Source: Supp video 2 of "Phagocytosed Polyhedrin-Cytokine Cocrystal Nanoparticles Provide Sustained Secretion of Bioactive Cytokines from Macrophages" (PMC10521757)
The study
The authors work with PODS, cube-shaped protein crystals (about 200 nm to 5 µm, most 0.5 to 2 µm) made of polyhedrin with a cargo protein built in. They test how phagocytic cells interact with these crystals and how the cells behave afterwards.

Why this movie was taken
It is part of the basic description of primary cells with crystals. Bone marrow-derived monocytes/macrophages (BMDMs) from C57BL/6 mouse tibias, cultured for 5 days, had first been loaded with an average of 5 PODS GM-CSF per cell. They were then given PODS eGFP at 5 per cell and monitored in a live cell imaging system for 24 h. The file is a single grey transmitted-light view; no fluorescence colour is seen in the supplied frames, so the two crystal types are not told apart by colour. It covers about 2 h 10 min in 26 s, or about 30 s per frame by calculation; a related still figure states 1 frame/min, so the interval is uncertain. No clock or scale bar is seen.

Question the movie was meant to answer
How do cells that already carry crystals behave when more crystals are added, in movement, shape and contact with the crystals?

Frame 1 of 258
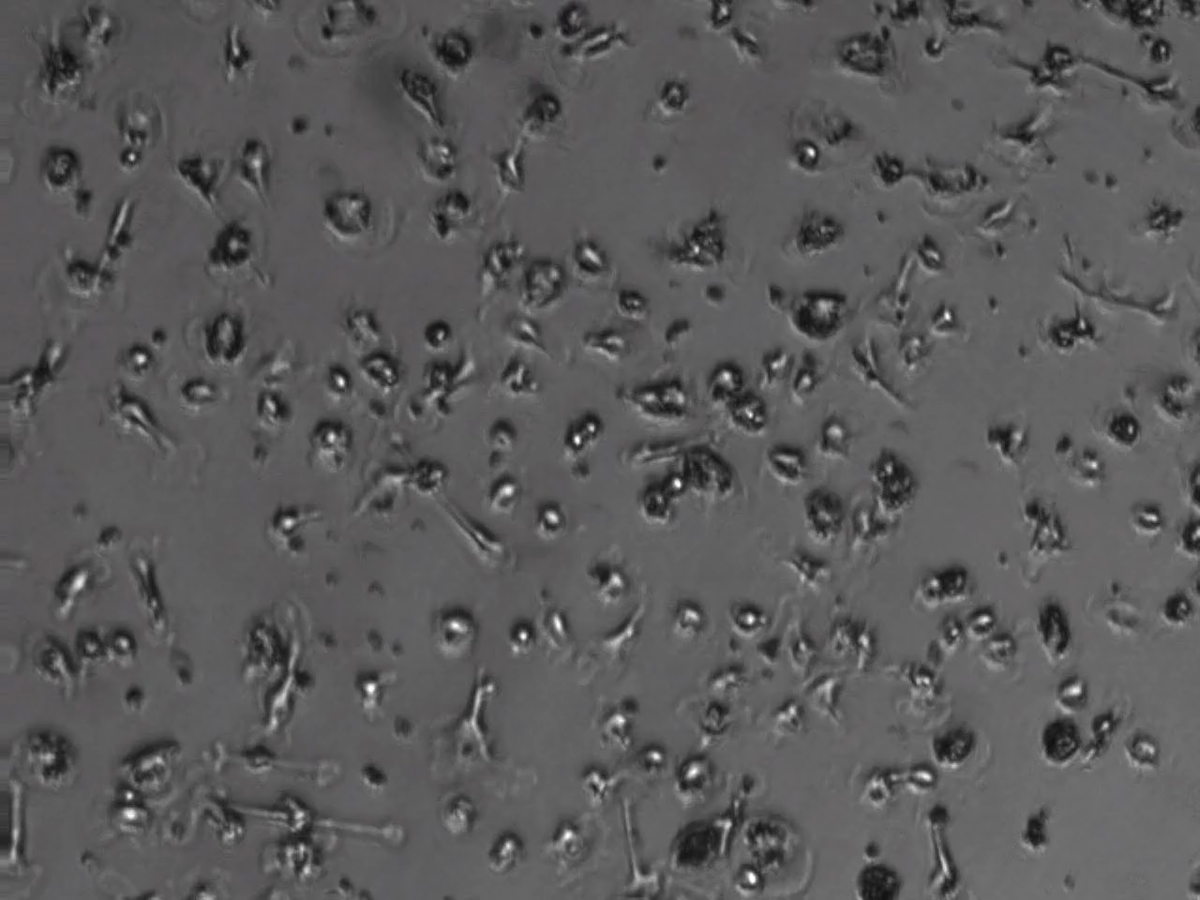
These are primary mouse macrophages and their monocyte precursors, professional phagocytes that adhere to the dish and explore it with actin-driven ruffles and processes. In other work, such cells engulf a particle by extending membrane around it, seal it into a phagosome and fuse that with lysosomes, whose proteases attack the contents. Polyhedrin crystals are dense and durable, so they should break down slowly; GM-CSF that escapes in active form could promote survival and differentiation. The experiment asks whether cells already carrying GM-CSF crystals still move, change shape and take up more when eGFP crystals are added.

The population is already mixed at the start. Many cells are compact and rounded, probably loosely attached or less differentiated, while others are polarised, with tapered bodies or long, thin processes ending in flared tips, and a few are broadly spread with a thin skirt of lamella. Several large cells are packed with dark, refractile granules, as expected of a crystal-laden phagocyte, though vacuoles or ingested debris would look similar without fluorescence. Small dark bodies lie between the cells and may be free crystals, clumps or cell fragments. Uptake is probably uneven across the population, but one frame cannot show movement or engulfment.

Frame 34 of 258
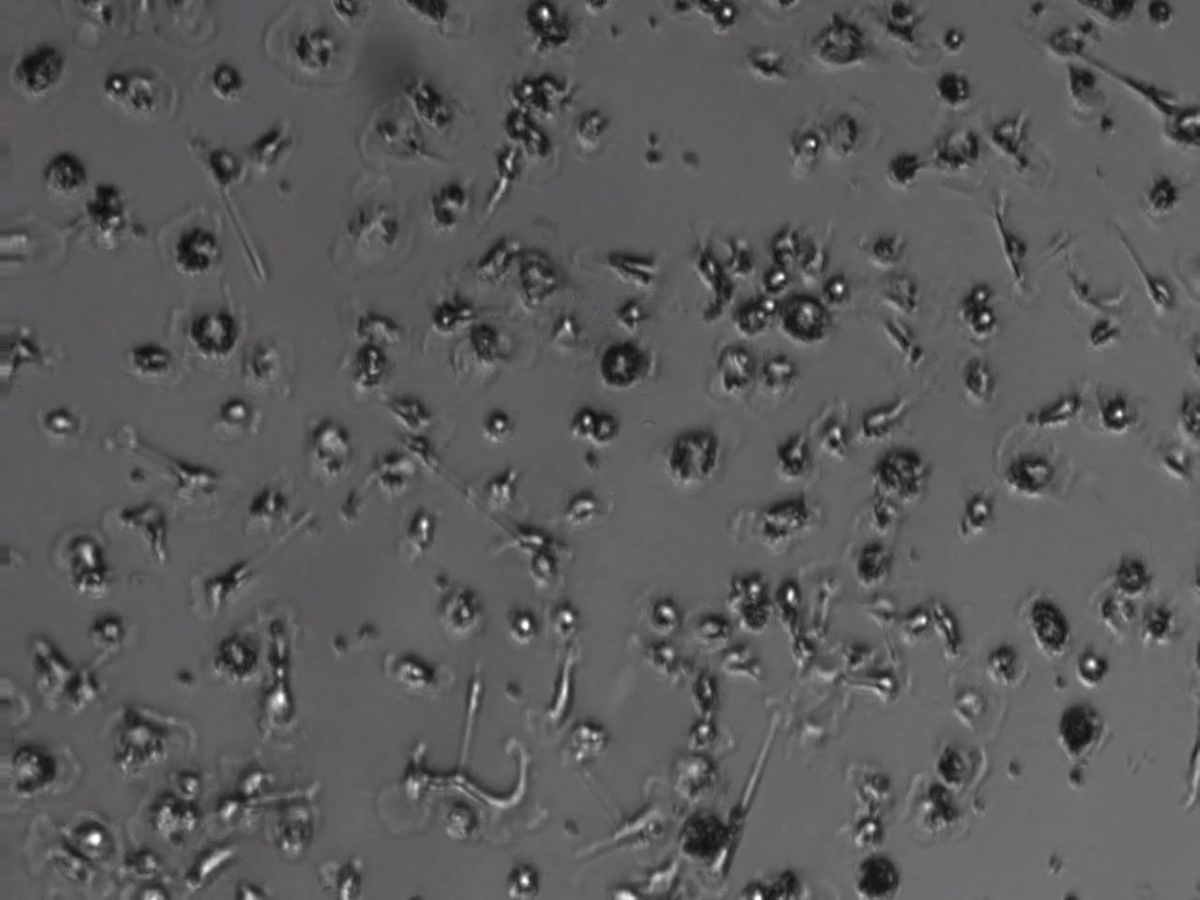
The macrophages are actively crawling and remodelling, so the crystals they were given earlier have not immobilised the population. Over roughly 16 to 33 minutes, depending on the true interval, many small cells changed neighbours and switched between rounded and elongated forms. One cell spread a broad, curved lamella while a straight tail stayed behind it, then narrowed into branching arms; probably actin pushed the front forward while the rear adhesion was slow to release. Another cell drew out a long, thin process.

The large, granule-packed cells travelled less. One darkly loaded cell stayed almost in place as several small cells gathered around it, which could reflect attraction or chance encounters. Their heavy cargo may slow them, but strong spreading or poor health would also fit.

The cells are also collecting the small dark bodies, probably by phagocytosis. Well-isolated free bodies fell from about two dozen to about half that, and single cases can be followed: a small elongated cell turned its front onto one body, which vanished into its outline over roughly 3 to 6 minutes while the next body along stayed free, and the curved lamella swept up a clump at its edge. Early on some bodies also slid along the dish and others settled into view, so drift contributes. Neither internalisation nor the bodies' identity as crystals is shown.

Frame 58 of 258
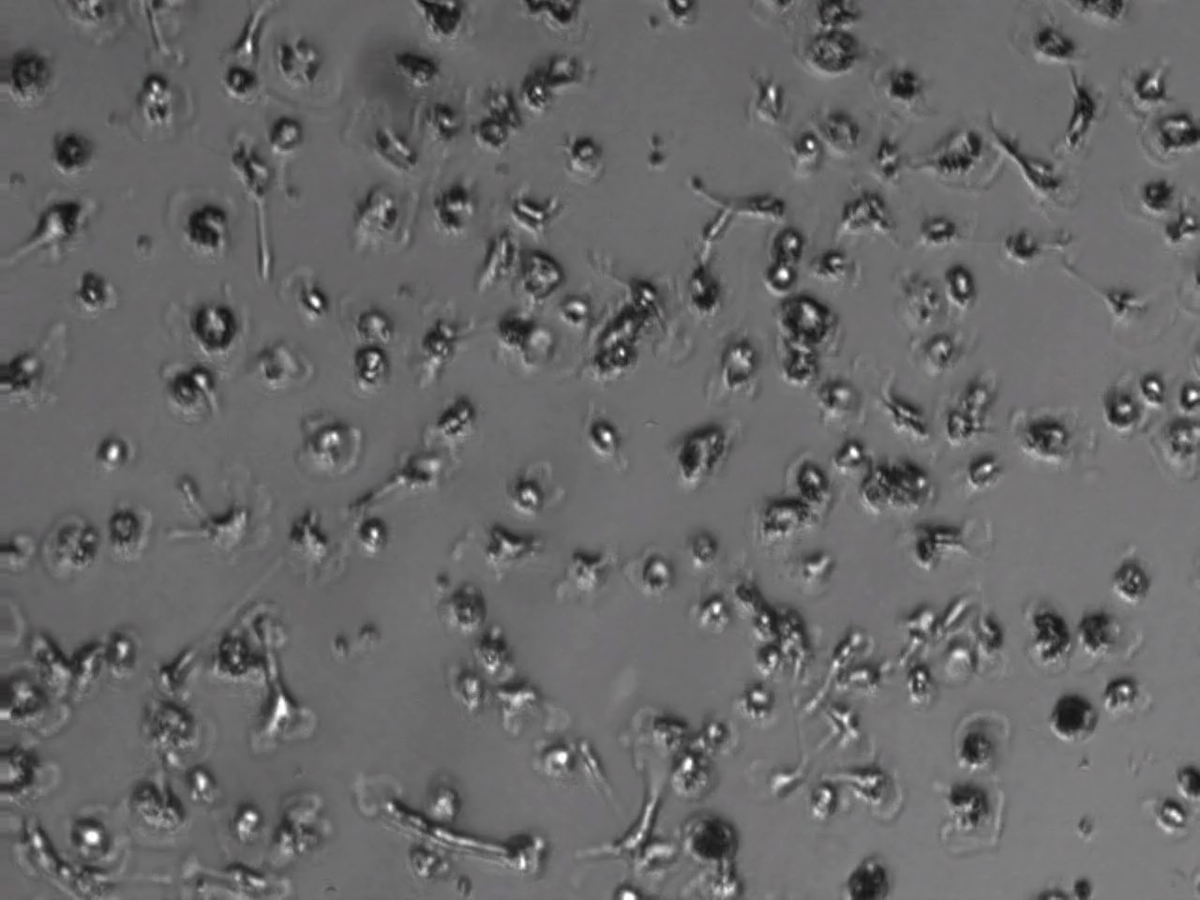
The macrophages keep resolving competing protrusions into single axes of movement. The branched cell noted earlier pulled in first its curved arm and then its straight tail, and became a stiff-looking, bipolar cell with a flared lamella at each end. Probably actin-driven fronts compete for membrane and tension until myosin contraction and adhesion release let the weaker ones collapse. A long process beside a dark, rounded cell was also withdrawn.

Granule-packed cells still remodel. One swept its lamella from one side to another while barely shifting; another crept steadily toward a loaded neighbour. Cargo therefore does not abolish protrusion or crawling, though a few very dark, round cells never spread and may be overfilled or dying.

Most small cells around the stationary loaded cell dispersed, leaving a few in contact, which favours brief encounters over lasting attraction. Capture can also work at a distance: late in the interval a forked cell laid a thin arm onto a free dark body several body-widths of that particle away and kept its tip there. Isolated free bodies roughly halved again, yet some stayed untouched, so clearance is patchy; internalisation is not resolved.

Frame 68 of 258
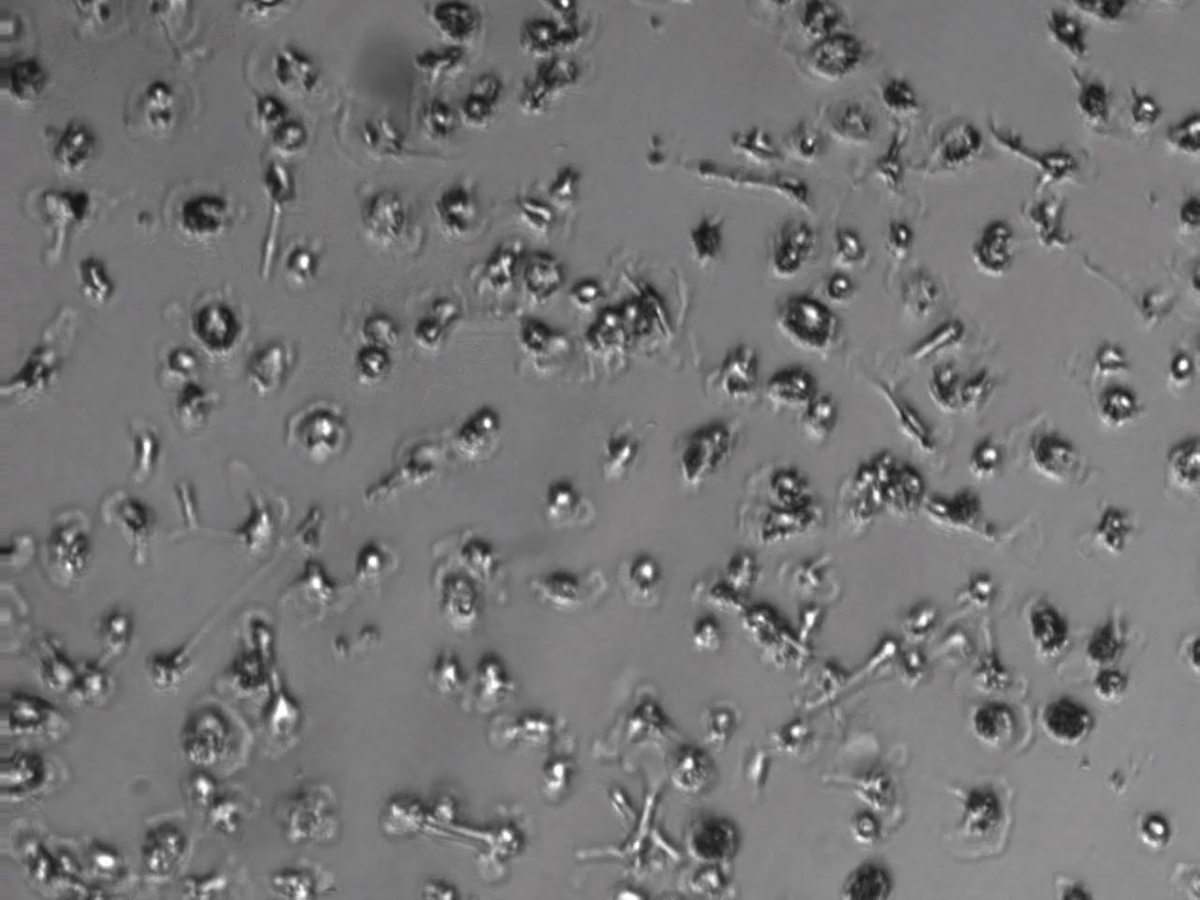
The macrophages are rebuilding their shape and contacts within about 5 to 10 minutes, so polarity here is short-lived. A small rounded cell stretched into a straight rod with faint lamellae, while the earlier bipolar cell shortened slightly and lost its flared front at one end. A forked cell dropped its link to a dark neighbour and straightened, but the tip of its thin arm stayed fixed to the free dark body it had reached. Probably local actin growth and actomyosin contraction keep trading dominance as adhesions form and let go, and a held particle may itself act as an anchor.

Contacts turn over just as fast. A small cell left the side of a large, ring-like, granule-packed cell that hardly moved, then joined another neighbour. Meanwhile a dark, granular cell drew its body up against a granular cluster while a thin fan stayed extended away from it. That could be attraction, collision or competition for material; no transfer or engulfment is resolved.

Several small free bodies remain uncollected, and the darkest round cells barely move, so activity still varies widely between cells.

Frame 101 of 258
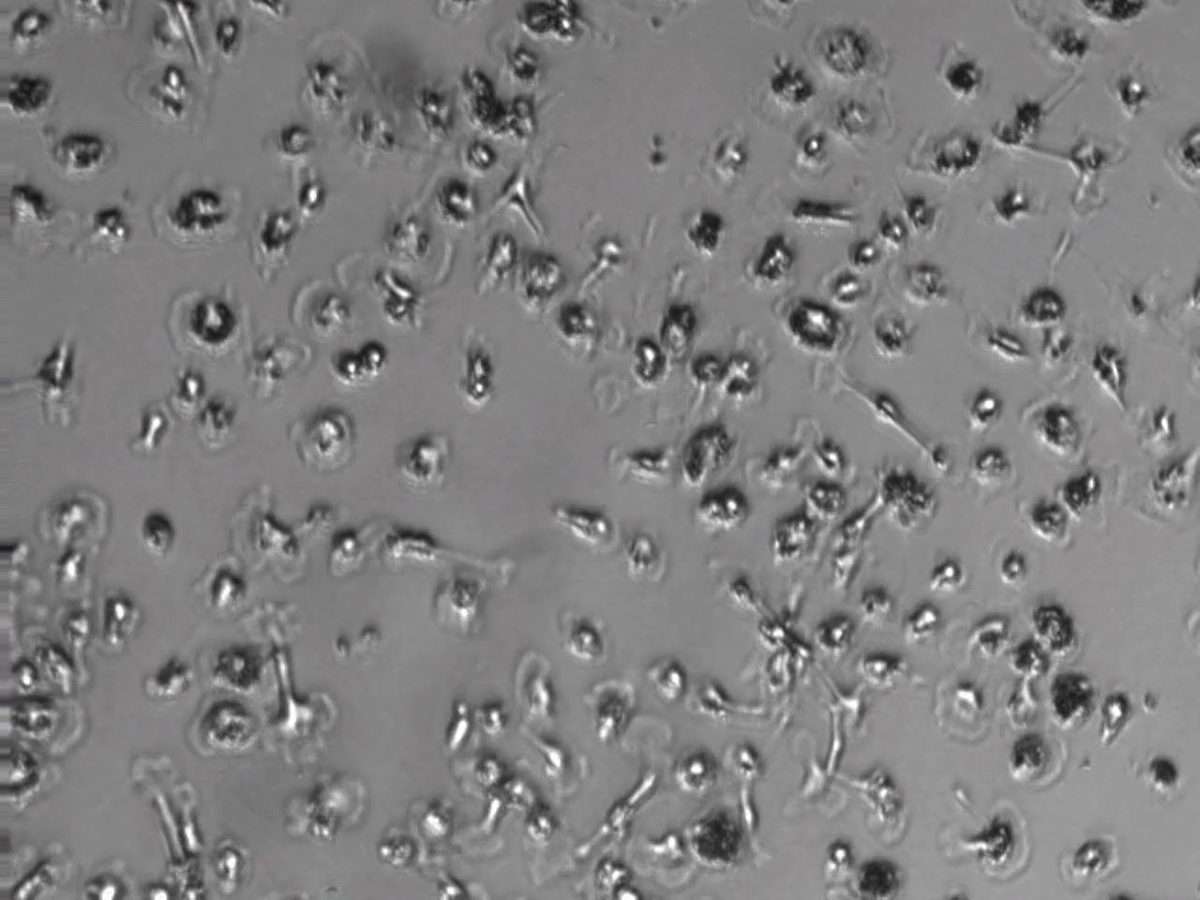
The macrophages are now separating slow, tethered stretching from rapid collapse. The forked cell gave up its long shape first: within a minute or two its straight arm pulled back, and the free body that had sat at its tip was gone from the dish. The cell probably reeled it in, as expected when a phagocyte's process grips a particle and contracts, though entry is not visible. A spindle cell lengthened between a large loaded cell and a dark granular one, then kept both ends extended while its body slid back toward the middle; probably adhesions held the tips as actomyosin tension recentred the nucleus. By contrast, a cell with long processes held them for much of the interval, lost them within about 3 to 5 minutes and became compact, as expected when adhesion fails under contraction.

Contact times also differ. The dark granular cell that had drawn up against a cluster soon crawled away, and a large granular group nearby loosened into separate cells. Another elongated cell remained joined to what was left of the first cluster for roughly 11 to 22 minutes; that could be adhesion, competition for cargo or attempted engulfment. Even one of the darkest round cells lengthened and put out a thin rim. Some free bodies remain unmoved, so clearance is still patchy.

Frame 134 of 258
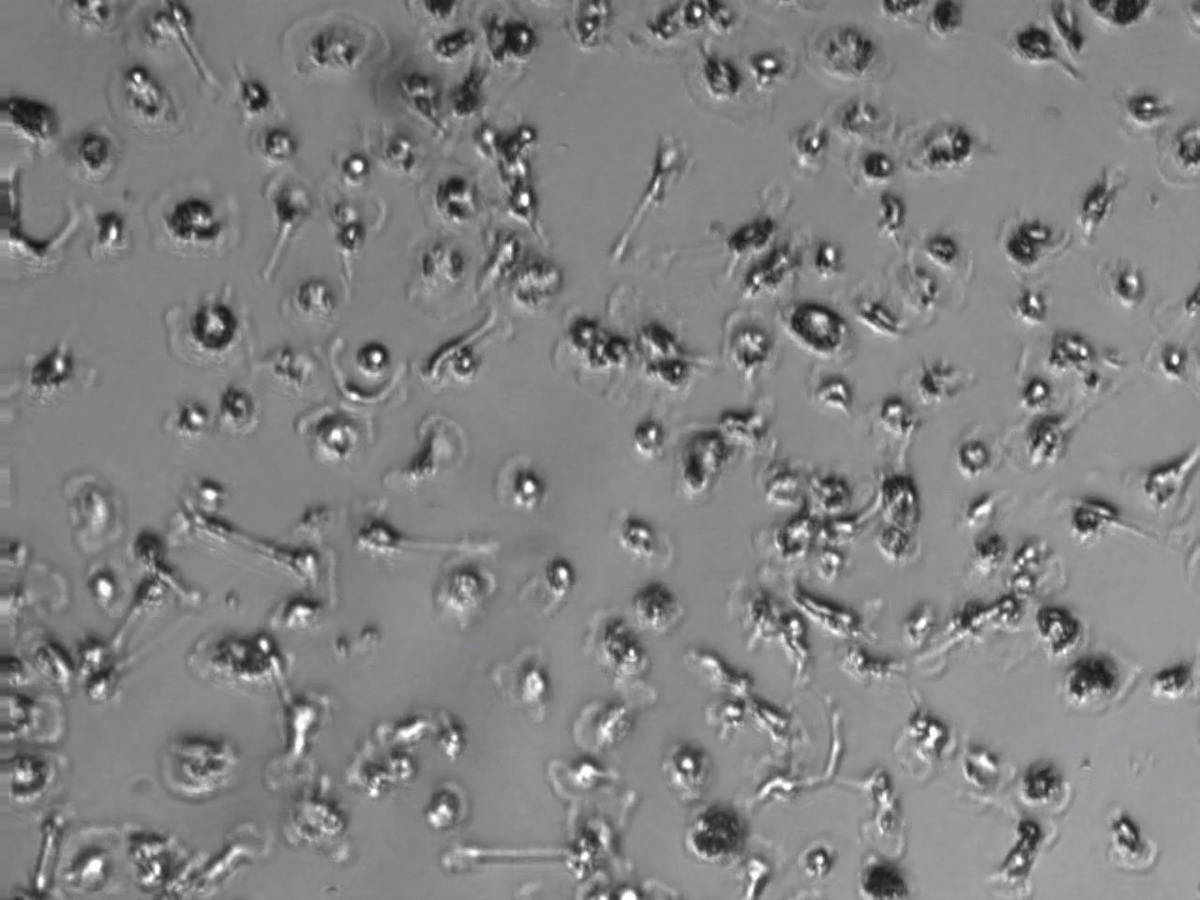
The macrophages are still foraging, and one gives a well-resolved approach to particles. A small cell extended toward an isolated pair of free dark bodies, its tail left near where it began. Its flared tip covered the nearer body and then the farther one within about 3 to 6 minutes, after which neither could be told apart from the cell. Actin-driven membrane has probably wrapped around them, but the cell may only be lying over them, and their identity as crystals is unproven. Another free pair remains untouched.

The spindle cell tethered between two loaded cells moved its body to the end away from the dark granular one. It then shortened over several minutes and became compact, with a thin strand toward that loaded cell; probably the far adhesion yielded under actomyosin tension. The loaded cell changed from spiky to smoother and longer while a neighbour's process stayed in contact for this whole interval of about 16 to 33 minutes. Not all contacts are therefore brief, though no cargo transfer is resolved.

One of the darkest round cells spread a thin lamella on one side and crept about half a body width. Dense contents therefore do not prove that such a cell is dead or unable to protrude.

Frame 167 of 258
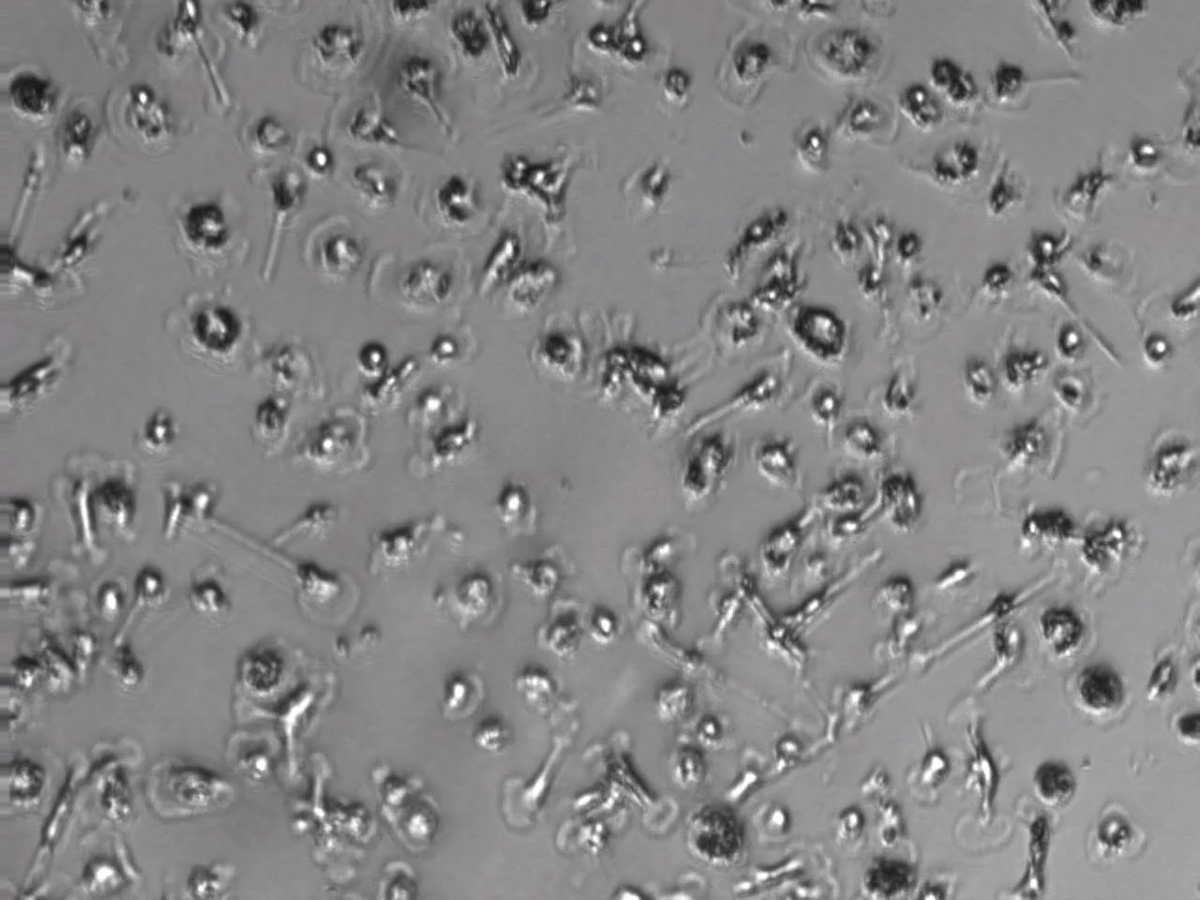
The macrophages are finishing one particle capture while others pull themselves into taut spindles. The cell that had covered the pair of free bodies withdrew its long tail, rounded up and crept aside, and the spot where the pair had rested was bare. The bodies therefore left with the cell, which favours uptake or firm attachment over mere overlap, although the inside of the cell is not resolved.

Near the middle of the culture, several small cells stretched into long cells with mid-placed bodies and thin arms, some within about 5 to 10 minutes, probably pulled by opposing adhesions. The rod-like cell beside the other, still uncollected pair shifted its bulk to one anchored end, leaving only a thin tether across its former length. Another long process persisted most of the interval, then vanished in the last 3 to 5 minutes.

A thin, crescent-shaped cell curved beside a dark, rounded body shrank over several minutes into a compact cell and crawled away, while the rounded body stayed put. It was a neighbour changing shape, not a phagocytic cup around the round cell.

Some contacts last: a process linking a loaded cell to its cluster persisted throughout, while a small cell touched the large ring-like cell only briefly. The darkest round cells changed little, though one kept a thin rim of lamella for part of the interval.

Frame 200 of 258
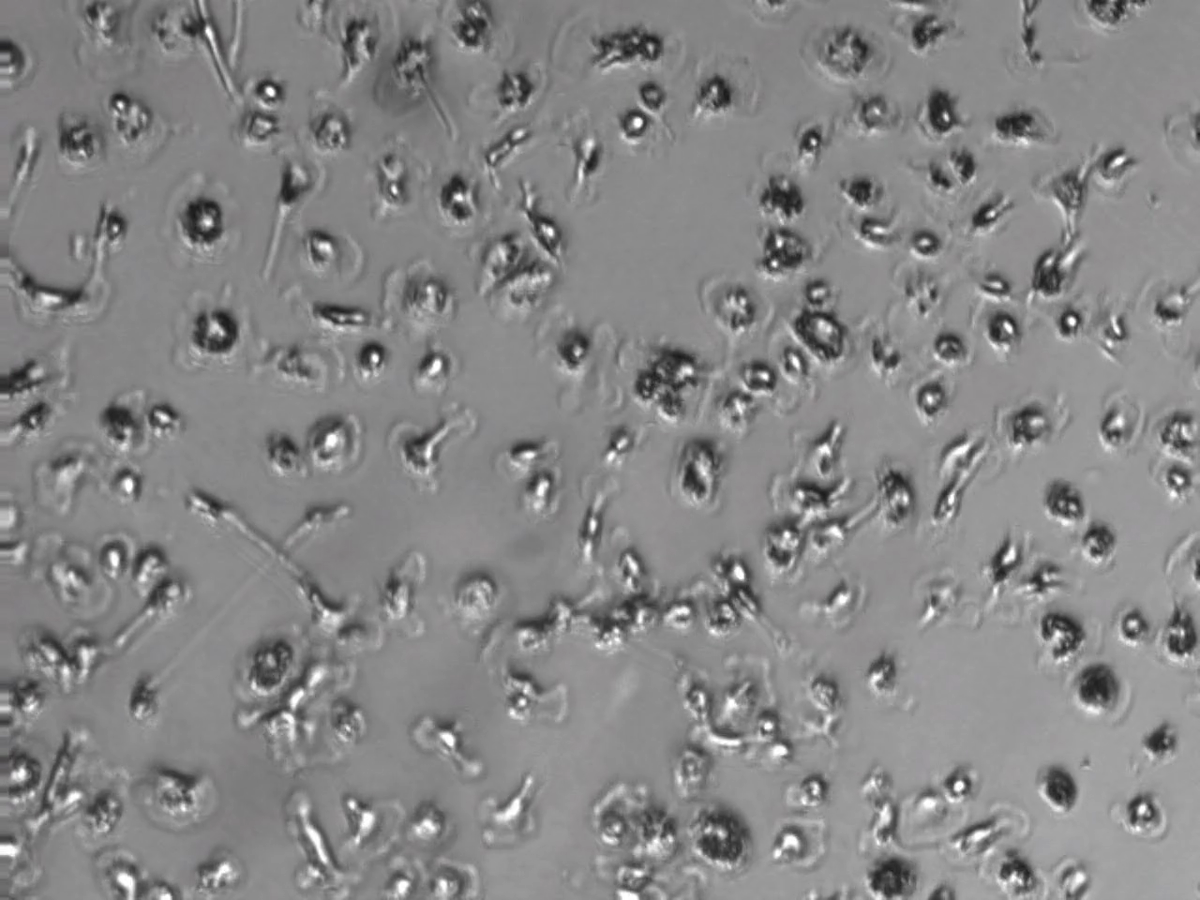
The macrophages are cycling between anchored extension and release, and loaded cells take part. A darkly granular cell near the large ring-like cell kept a long, straight process through most of the interval, then lost most of its length within about 1 to 2 minutes and rounded up. Cargo, if that is what the granules are, has not blocked the cycle; myosin tension probably pulled the distal adhesion free. A nearby small cell built a similar tether over about 6 to 12 minutes by moving its body away from a fixed tip, held it, then withdrew it in about 3 to 6 minutes. In these two cells release is the fast step, as expected when a loaded adhesion fails all at once.

The isolated pair of free dark bodies has been drawn together until the two nearly touch, beneath thin lamella from the neighbouring cells and beside the anchored end of the rod-like cell. Membrane is probably gripping and moving them, an early step toward capture, since they had stayed apart for most of the movie.

Most of the central spindles shortened, and small cells there gathered into a loose row, by adhesion, attraction or crowding. Small cells again came up against the ring-like cell, which barely moved. The darkest round cells stay almost in place.

